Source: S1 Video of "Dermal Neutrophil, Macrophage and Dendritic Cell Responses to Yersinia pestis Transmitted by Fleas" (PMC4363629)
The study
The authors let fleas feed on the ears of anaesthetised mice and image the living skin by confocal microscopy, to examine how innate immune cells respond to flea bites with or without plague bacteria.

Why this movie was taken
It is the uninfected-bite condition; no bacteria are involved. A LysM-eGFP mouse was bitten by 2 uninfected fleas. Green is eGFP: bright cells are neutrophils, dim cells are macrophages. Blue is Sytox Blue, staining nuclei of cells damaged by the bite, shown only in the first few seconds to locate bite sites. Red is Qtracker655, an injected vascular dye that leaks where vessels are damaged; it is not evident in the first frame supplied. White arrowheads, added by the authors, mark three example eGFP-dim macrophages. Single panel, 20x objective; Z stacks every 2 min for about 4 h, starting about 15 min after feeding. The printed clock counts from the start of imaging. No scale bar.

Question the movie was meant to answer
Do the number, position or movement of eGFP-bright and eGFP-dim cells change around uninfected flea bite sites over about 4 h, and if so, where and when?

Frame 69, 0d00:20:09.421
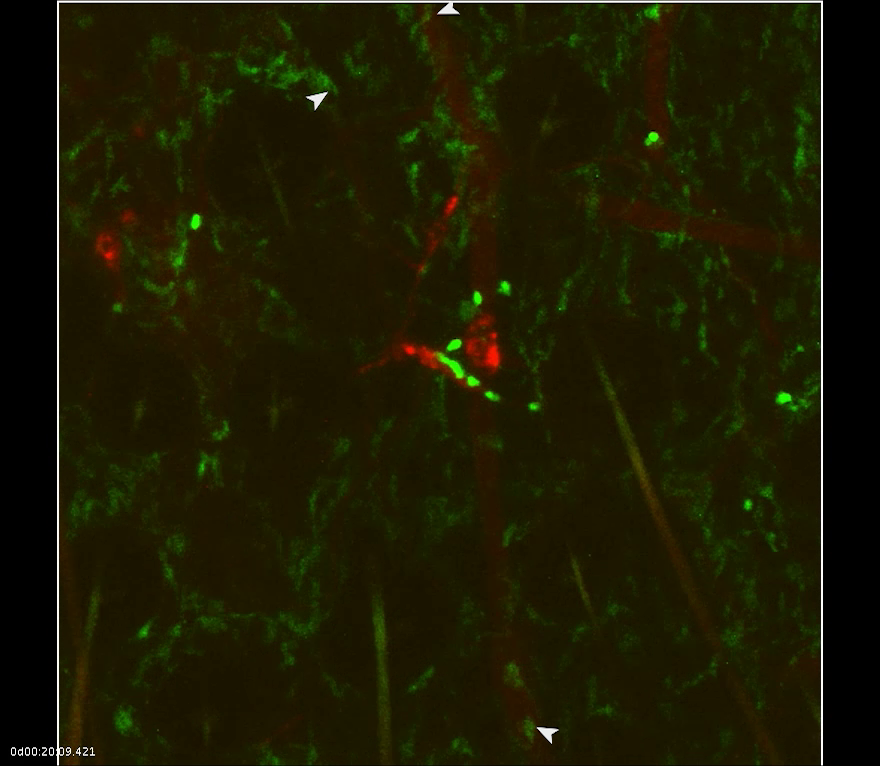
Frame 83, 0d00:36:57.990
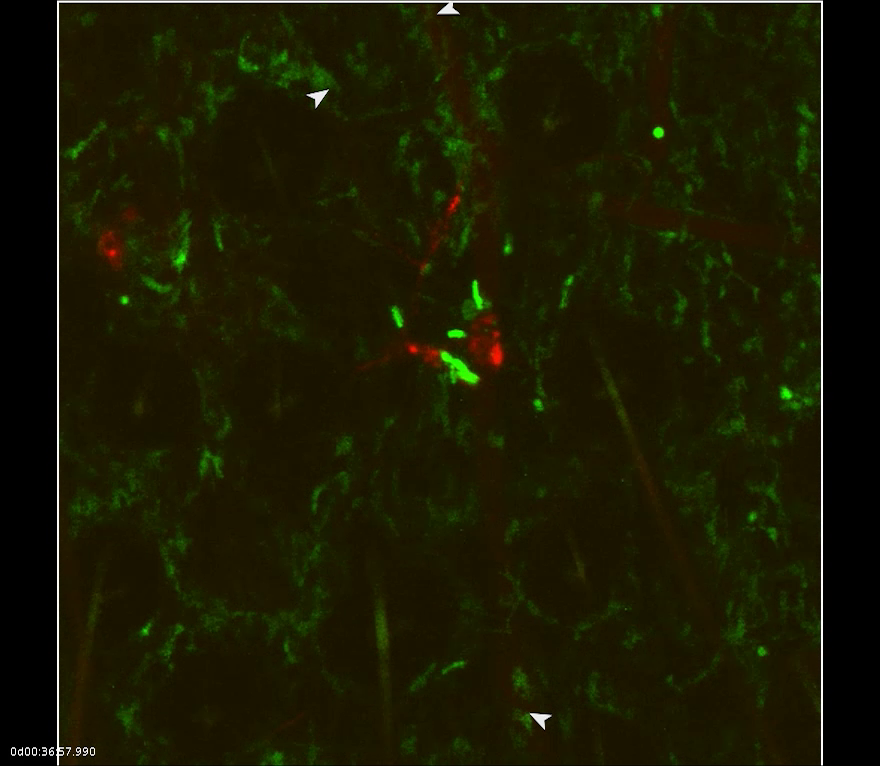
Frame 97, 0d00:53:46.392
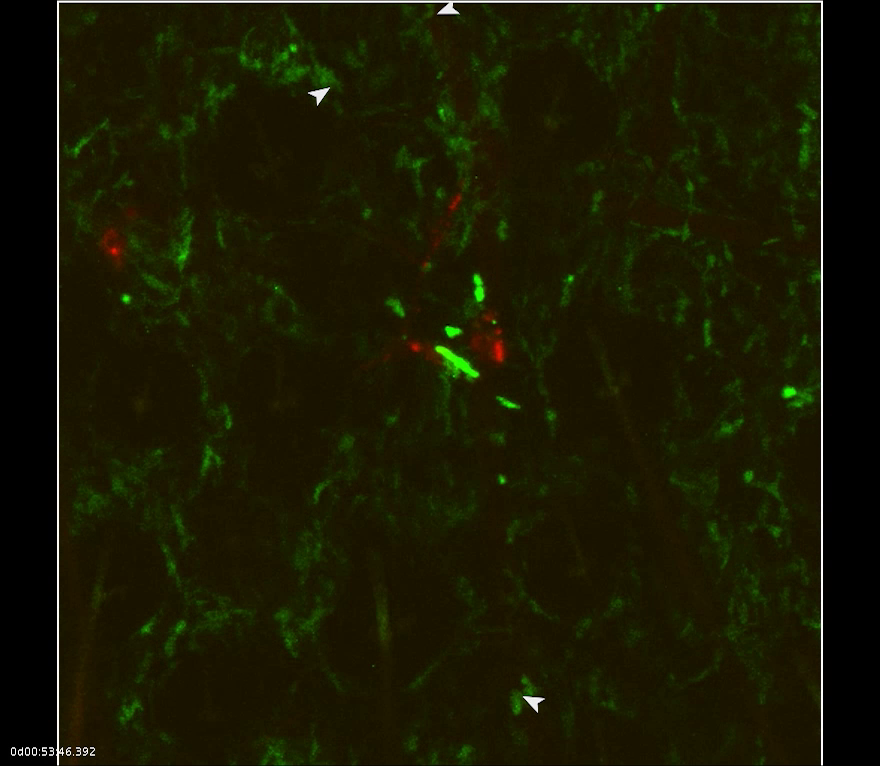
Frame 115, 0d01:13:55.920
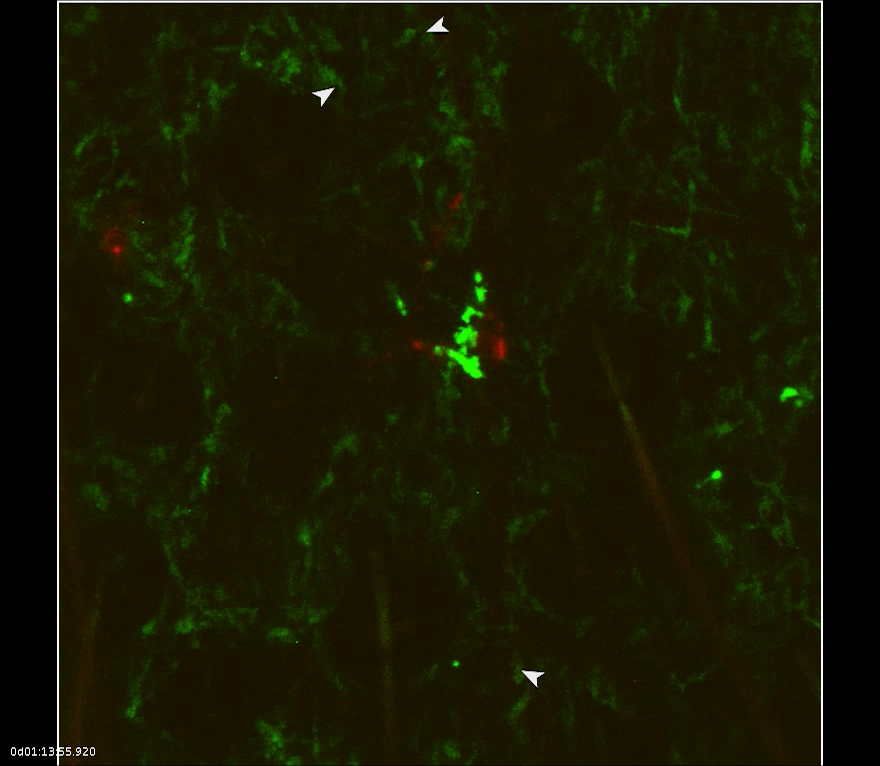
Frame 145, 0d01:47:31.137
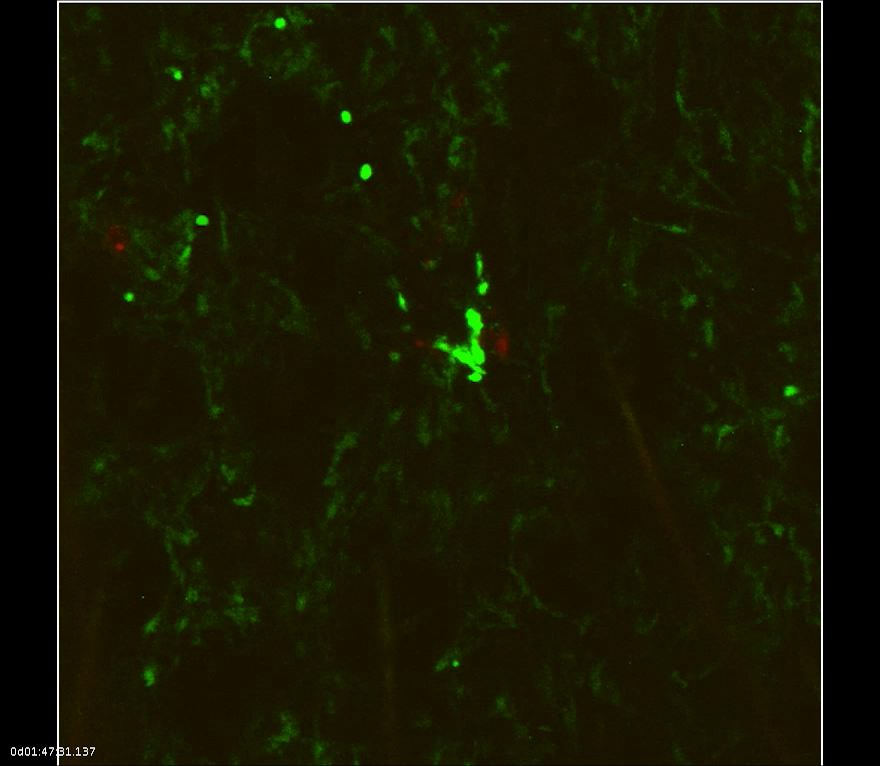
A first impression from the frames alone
Dense dead cells at one bite recruit almost no neutrophils while the other bite forms a cluster. Seen: the other bite starts with two dense Sytox clusters, dye deposits and a neutrophil already nearby, yet that neutrophil leaves and only one small round body remains through 225 minutes. The central bite has more intense dye on a large vessel and branch, and gathers cells from about 13 minutes. Known: tissue-resident macrophages can cloak small sterile lesions and prevent neutrophil swarming in other tissues. Inference: dim macrophages already close to the other bite may cloak it, or serious vessel injury may be the deciding factor. The movie holds both outcomes in one ear, but it has only one example of each.

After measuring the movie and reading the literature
Neutrophils gather at one flea bite, skip another
In one mouse ear, neutrophils piled up at one uninfected flea bite next to a large blood vessel while another bite area with dead cells and leaked dye stayed almost empty for nearly four hours, a difference the authors report themselves and whose cause this movie cannot settle.

Two fleas without plague bacteria bit this ear, leaving dense groups of dead cells at the left and near the centre. Their fates differ sharply: bright neutrophil signal within 100 pixels falls from 184 to 0 on the left and rises from 252 to 1,943 in the centre, with sustained growth from about 13 minutes. All three thresholds agree, and opposite trends in the same frames exclude bleaching. The observation is confirmed, for one bite area of each outcome, in one ear.

What cannot be tested comes first. No movie here offers many dyed bites, macrophage depletion or recoverable depth, so cause is untested.

Two details need correcting. The central cluster forms about 75 pixels from its dense dead clump, towards the large vessel; all three dense clumps were nearly neutrophil-free for the first half. Scattered dead nuclei beside the vessel did lie near neutrophils. And the left clumps did not start with unusually many dim macrophages, although one neighbouring patch was slightly enriched.

Vessel-side recruitment is the best explanation, but only at about 40%. Later neutrophils lie near the initial dye more than random placement would give (p=0.04, 0.005, 0.005), and the first cell sits on the dye-filled branch. Against it, neutrophils between frames 63 and 100 were no closer to dye than chance (p=0.48), proximity to dead cells is nearly as good, and the left leak exceeded that of a branch that later filled. Leak amount alone fails. A chance seeding cell, bite age, depth or saliva remain open.

Cloaking is weaker. Dim cells do build up strongly on the left, and the central clump began in macrophage-poor skin. But most build-up follows the central cluster, one left measurement falls late, dim signal rises centrally too, and wrapping was not shown.

Elsewhere, recruitment differs between foci in S2 and S4 but there roughly follows dead-cell amount, against the reader's title; S3 shows a swarm with little dead-cell stain. These are infected-flea conditions without vascular dye.

The authors already report the contrast: neutrophils are 'much more heavily recruited to the flea bite near the center' of Fig 1D, and at blocked bites numbers did not track Sytox. Sand fly work places swarms at presumed vascular damage, and flea bite histology is similarly uneven. New here are only the measurements. The finding is real, already in the paper, and unexplained.

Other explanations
1. Early neutrophil seeds a self-amplifying swarm by chance (about 20%). For: one cell on the central branch in frame 1, growth around it. Against: a left neutrophil was present too and left, though 60-80 px from the clump. Untested: signalling.
2. Different bite age, depth, saliva or feeding success (about 20%). For: bites made during one feeding can differ in all four. Against: macrophages, dye and passing neutrophils are all visible at the left, so it was not simply unsampled; depth cannot be recovered from the projection.
3. Macrophage cloaking at the left (about 10%). For: dim signal reaches 7.7x and 12.7x field mean there, above every control; the right-hand patch is 4.6x by frame 97; the central clump started macrophage-poor, at the 7.5th percentile. Against: the left clumps were not enriched at the start; the lower-left clump stays within the control 95th percentile until frame 225; the left-upper signal falls to 0.1-0.5x in the 40-px test at frames 209-237; the central clump rises too (to 4-5x, partly halo). No wrapping or depletion tested.
4. Dead-cell amount alone (about 7%). For: S2 and S4 foci rank that way, and central scattered nuclei lie near neutrophils. Against: in S1 the two left foci together (2,522 px) match the central one (2,345 px) with opposite outcomes.
5. Threshold, bleaching or drift artefact (below 3%): opposite trends in the same frames, at 3 of 3 thresholds.

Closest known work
Nearest: PMC4363629 (source, opened) states this contrast in this field. Left as new: only the numbers, the offset of the cluster from the dense clump, and macrophage build-up at the quiet area.
PMC7660907 (opened, keyword passages): at sand fly bites in mouse skin, neutrophils swarm locally at presumed vascular damage and deposits away from it meet few neutrophils. Same idea; differs in vector, and damage there is inferred from the swarm.
PMC4177749 (opened, keyword passages): X. cheopis bites cause mild, uneven inflammation; 10 of 15 mice matched unbitten skin, one had a neutrophil focus. Same heterogeneity, other methods.
PMC8648768 (opened): cites Uderhardt et al. 2019 (cloaking) but the passages returned did not describe it; the original was not available, so it is a lead only.
PMC9672103, PMC6456621 (not opened, abstracts): neutrophil exit hotspots on vessels.

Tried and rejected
Threshold or bleaching artefact: rejected. Repeated frames: each time point fills about two or more frames, so frames are not independent. Dye amount as sole cause: does not rank the four sites. Early neutrophils closer to dye than chance: not supported, p=0.48. Macrophages pre-positioned around the left dead clumps: not above controls. Dead-cell amount alone: fails within S1, but holds roughly in S2 and S4. S5-S6 not opened because larger numbers of bacteria would confound.

